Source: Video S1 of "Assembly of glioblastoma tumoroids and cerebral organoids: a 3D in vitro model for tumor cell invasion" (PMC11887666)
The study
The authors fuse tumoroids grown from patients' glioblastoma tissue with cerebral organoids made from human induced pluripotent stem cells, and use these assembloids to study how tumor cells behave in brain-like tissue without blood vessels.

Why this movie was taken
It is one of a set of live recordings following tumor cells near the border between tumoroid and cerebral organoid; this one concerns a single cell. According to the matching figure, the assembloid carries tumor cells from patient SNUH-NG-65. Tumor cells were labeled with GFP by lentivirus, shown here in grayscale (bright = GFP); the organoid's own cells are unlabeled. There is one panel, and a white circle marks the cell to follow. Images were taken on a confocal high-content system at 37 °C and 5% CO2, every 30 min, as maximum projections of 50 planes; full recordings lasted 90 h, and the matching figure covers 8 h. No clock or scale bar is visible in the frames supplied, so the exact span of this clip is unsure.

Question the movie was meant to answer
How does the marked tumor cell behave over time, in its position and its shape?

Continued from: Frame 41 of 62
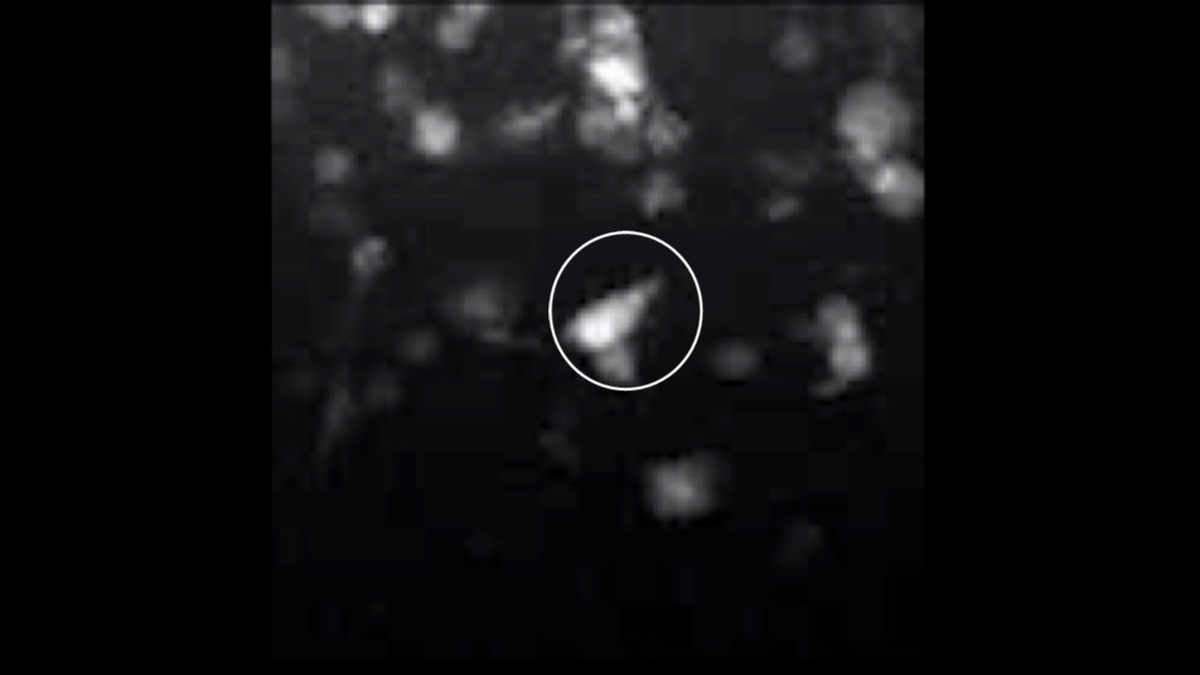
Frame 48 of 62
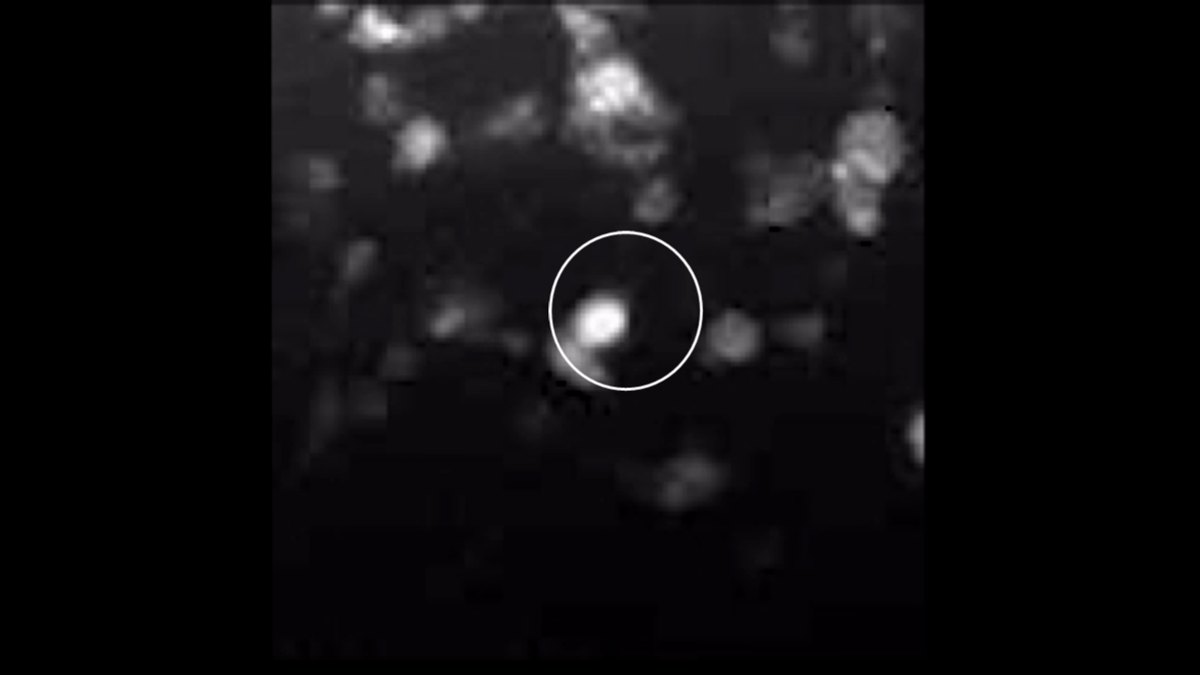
The marked tumor cell completes a step along its leading process, then gives most of it up. Its soma first advances about one body width along the line of the process, which shortens into a thick, blunt front as a gap opens behind. This fits contraction drawing the nucleus forward. The soma then reverses by most of that distance and ends compact and intensely bright, with no visible process. The front probably lost grip or met resistance; a small shared shift among nearby cells is too slight to explain the return. Rounding before division is possible, but I see no daughters.

The neighbor slides sideways, opposite to the marked cell's advance, and ends curved against its other flank, so it is more mobile than it first seemed.

In the far-side group, the leader holds its place, then disappears from it, leaving a dim fragment. A bright cell appears at the field's edge, deeper toward the organoid side; it could be the leader after a fast jump, but the link is not shown.

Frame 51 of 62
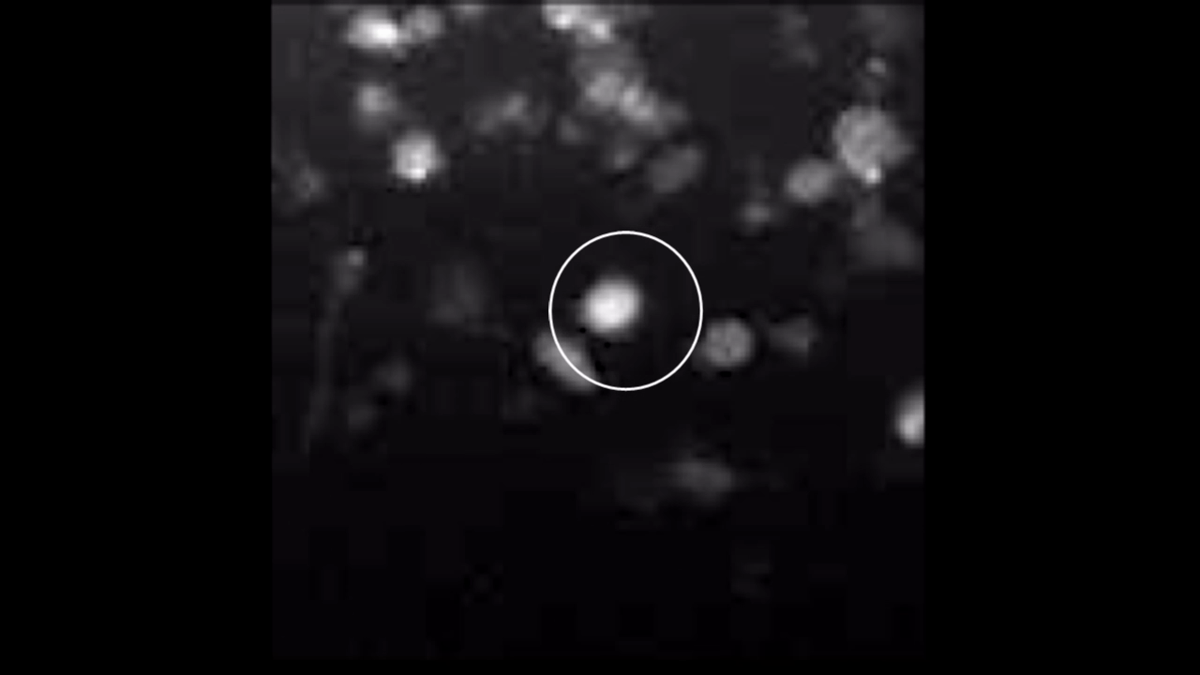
The marked tumor cell stays rounded and separates from its neighbor without starting a new step. Its soma shifts about a third of a body width toward the tumor-rich side, while the neighbor keeps its place and straightens from a curve into an oval, leaving a clear gap. This latest contact was therefore brief, with probably little adhesion holding the two cells. The marked cell's GFP is a little less intense across a slightly wider body, suggesting that its contraction is relaxing or its depth has changed. No process or daughter is visible.

At the opposite flank, a small tumor cell now has a thin strand several body lengths long running toward the sparse zone. A dim, spindle-shaped cell had long occupied the outer part of this path, brighter earlier than the strand is now. The strand may therefore be a leading process, a tumor microtube, or that spindle cell stretched thin and lined up with the bright body in projection.

The bright cluster's dense mass gives way to several dimmer bodies, through dispersal or depth change. In the far-side group, a compact oval cell replaces the ragged one. The bright cell at the field's edge moves farther into view, making entry from outside at least as likely as a jump by the leader.

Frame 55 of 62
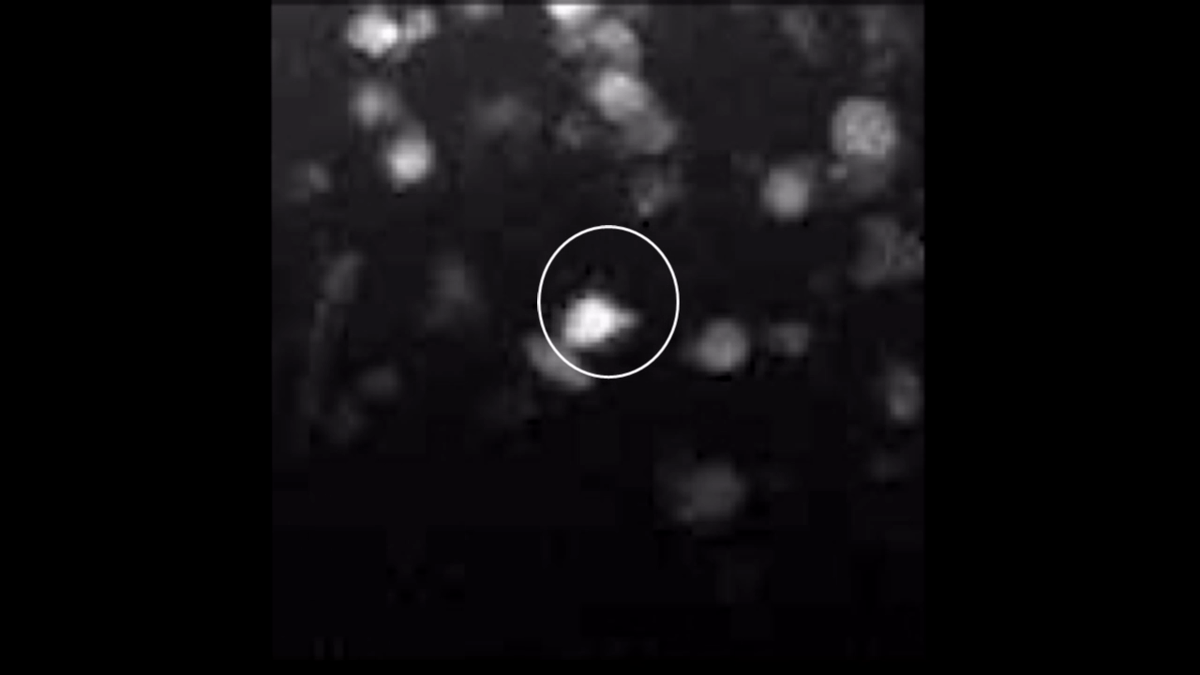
The marked tumor cell ends its pause by polarizing again and re-closing the gap with its neighbor. Its soma moves about a third of a body width toward that neighbor and slightly toward the sparse zone, more than the small shift shared by surrounding cells. The round body becomes a bright wedge whose short point faces away from the neighbor. The point could be a new actin-driven front, but because the soma moved the opposite way, a rear not yet pulled in by actomyosin is equally plausible. The renewed contact, or overlap in projection, makes my inference of little adhesion less secure. There is still one body, with no sign of division.

In the far-side group, the oval cell rounds up and moves about half a body width toward the marked cell, separating from its larger companion. The isolated tumor cell deepest in the sparse zone also rounds up and edges deeper. The long strand persists, though fainter, across this single imaging interval. That is no longer than the marked cell's own long process lasted, so it does not yet stand out as a stable tumor microtube.

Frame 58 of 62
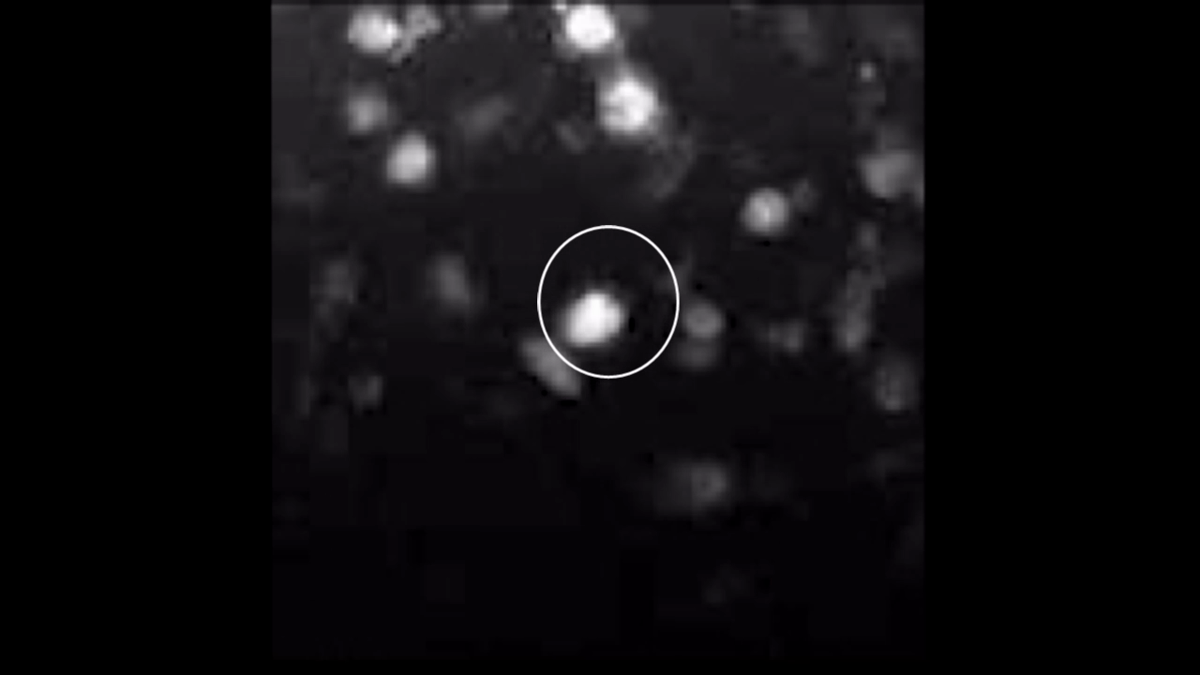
The marked tumor cell draws its point back in and returns to a compact, bright oval. Its soma stays almost in place, so this is a change of shape without a step. Because the body had already moved the opposite way, this favors a lagging rear pulled in by actomyosin, though a front that failed to grip remains possible. The neighbor edges slightly away, leaving little or no contact, and there is still no division.

Other tumor cells move more. On the marked cell's other flank, a rounded cell shifts about half a body width toward it, leaving a dim lobe behind, perhaps its rear or a second cell. In the far-side group, the separated round cell advances again by a similar amount, while its large companion leaves its place, through movement or depth change. The bright cluster resolves into two intense, rounded cells. The long strand is now barely traceable, so its durability was limited, unless it left the imaged depth.

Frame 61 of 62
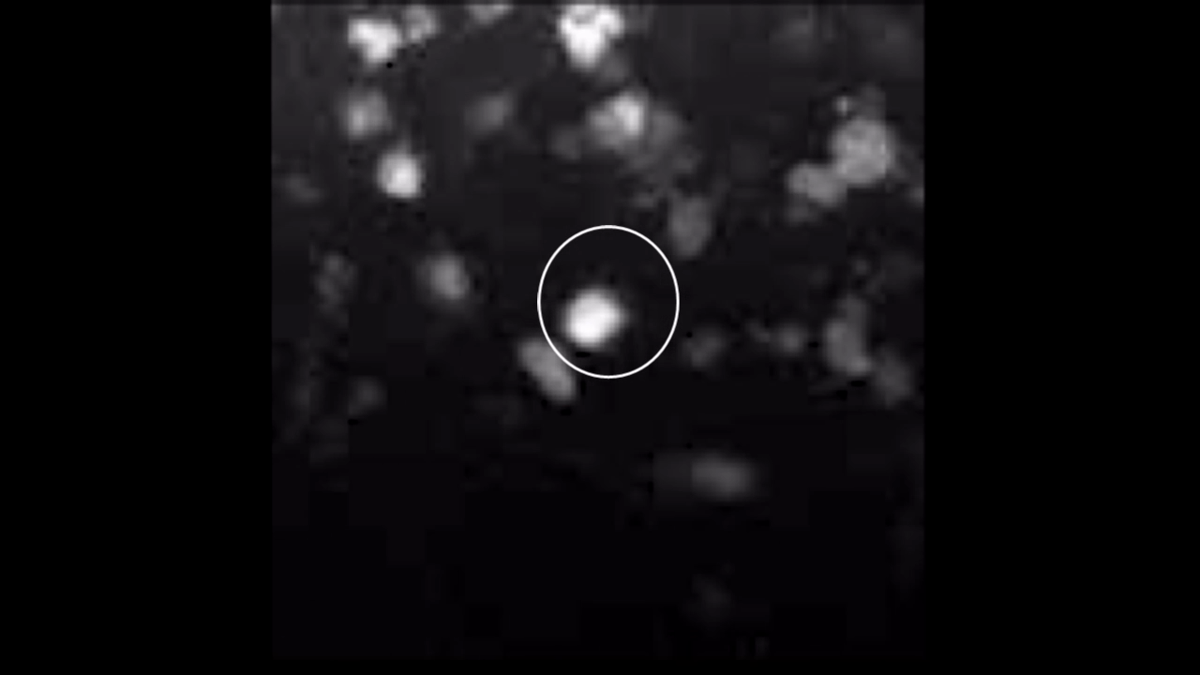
The marked tumor cell stays parked: its soma barely moves, and its outline only rounds slightly with no process or daughter. Its cortex is probably still contracted between attempts to polarize. The neighbor also holds its shape and place beside it, so this pause belongs to these cells and not to the tissue as a whole.

Around them, tumor cells rearrange quickly. In the far-side group, the round cell that had been advancing toward the marked cell is gone from its place, and a lobed body now abuts a large cell about one body width back. It probably reversed and rejoined its companion, though a different cell may have risen into view. On the other flank, the rounded cell disappears while its dim lobe persists, favoring a second cell or fragment over a rear. A dim, elongated body appears between that site and the bright cluster; either could be its source. The cluster's lower cell becomes dimmer and irregular, and the deepest isolated cell stretches sideways.

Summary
Glioblastoma cells at the border of this assembloid move singly and in bursts through unlabeled neural tissue. The marked cell stays rounded to short and blunt: it puts out brief protrusions, shifts its soma and rounds up again, probably through actomyosin contraction with actin-driven or bleb-like fronts. The clip repeats each image for three or four frames and holds only 19 different images; at 30 min per image it spans about 9 h, close to the 8 h of the matching figure. Times below rest on that interval.

The marked cell began dim and compact (frame 1), tested two fronts (frames 8 and 11), then stepped toward the sparser, probable organoid side (frame 15, about 2 h). It paused (frame 18), passed its neighbor (frame 21, about 3 h), paused again (frame 25) and tried a front that it withdrew (frames 28–35). It next grew a long leading process and stepped along it, partly back toward the tumor-rich side, before reversing most of that step (frames 41–48, about 6–7 h). From frame 51 it stayed mostly compact, with one brief wedge (frame 55). Surrounding tumor cells moved out of step, some advancing and others retreating or vanishing, perhaps by leaving the imaged depth.

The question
The movie answers partly. The marked cell alternates between compact pauses (frames 18, 25, 51 and 61) and polarized shapes (frames 8, 28, 41 and 55), and its position changes in bursts of up to about one and a half body widths per 30 min, with reversals. Frames 11–15 and 41–48 best show a process preceding a step, while frames 28–35 show a front withdrawn without one. It travels roughly eight body widths in projection but ends only about two from its start, mostly along the border and about one width deeper. Its outline is never more than about twice as long as wide, whereas the cell followed in the study's mesenchymal single-cell movie is a spindle three to six times as long as wide during most of its travel. This cell therefore moves in a more amoeboid-like way, a reading from shape alone: protrusion shape need not reveal its mechanism, and blebs grow in tens of seconds (PMC9337749), far too fast for 30 min sampling. Identity is least secure between frames 18 and 21, where two cells share the circle and the followed body doubles in size, and less so between frames 11 and 15. Maximum projection hides movement in depth, and without a scale bar I cannot give speeds in micrometers.

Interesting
First, the marked cell brightens in two jumps that coincide with its two large steps. Summed GFP rises by about two thirds at frame 15, then more than doubles at frame 21 as its outline also doubles, and it stays large and bright afterward. Thickening cannot explain this well; a shallower depth, an overlapping cell or a switch to a different cell could. Confidence is high in the jumps, low in their cause. Single planes, shorter intervals and a second constitutive label would separate these.

Second, the marked cell passes its neighbor, touches it repeatedly, then separates (frames 21–58), and the neighbor slides the opposite way during the marked cell's advance (frames 41–48). Contact may redirect both cells, or they may simply share a tight gap. Confidence is moderate in the encounters, low in any signaling. Membrane labels in 3D, many paired tracks and adhesion blockade, such as of N-cadherin, could test this.

Third, a long, thin strand is clear at frame 51, fainter at frame 55 and barely traceable by frame 58, so it is distinct for an hour at most. A dim spindle-shaped cell lay along its outer part for hours before. It could be a transient tumor microtube, a leading process, that spindle cell in projection or a structure that left the imaged depth. Confidence is moderate that the strand is cellular, low in its type. Membrane GFP, faster stacks and connexin-43 staining with dye-transfer assays would help; connexin 43 is abundant in glioblastoma microtubes in culture (PMC12916726).

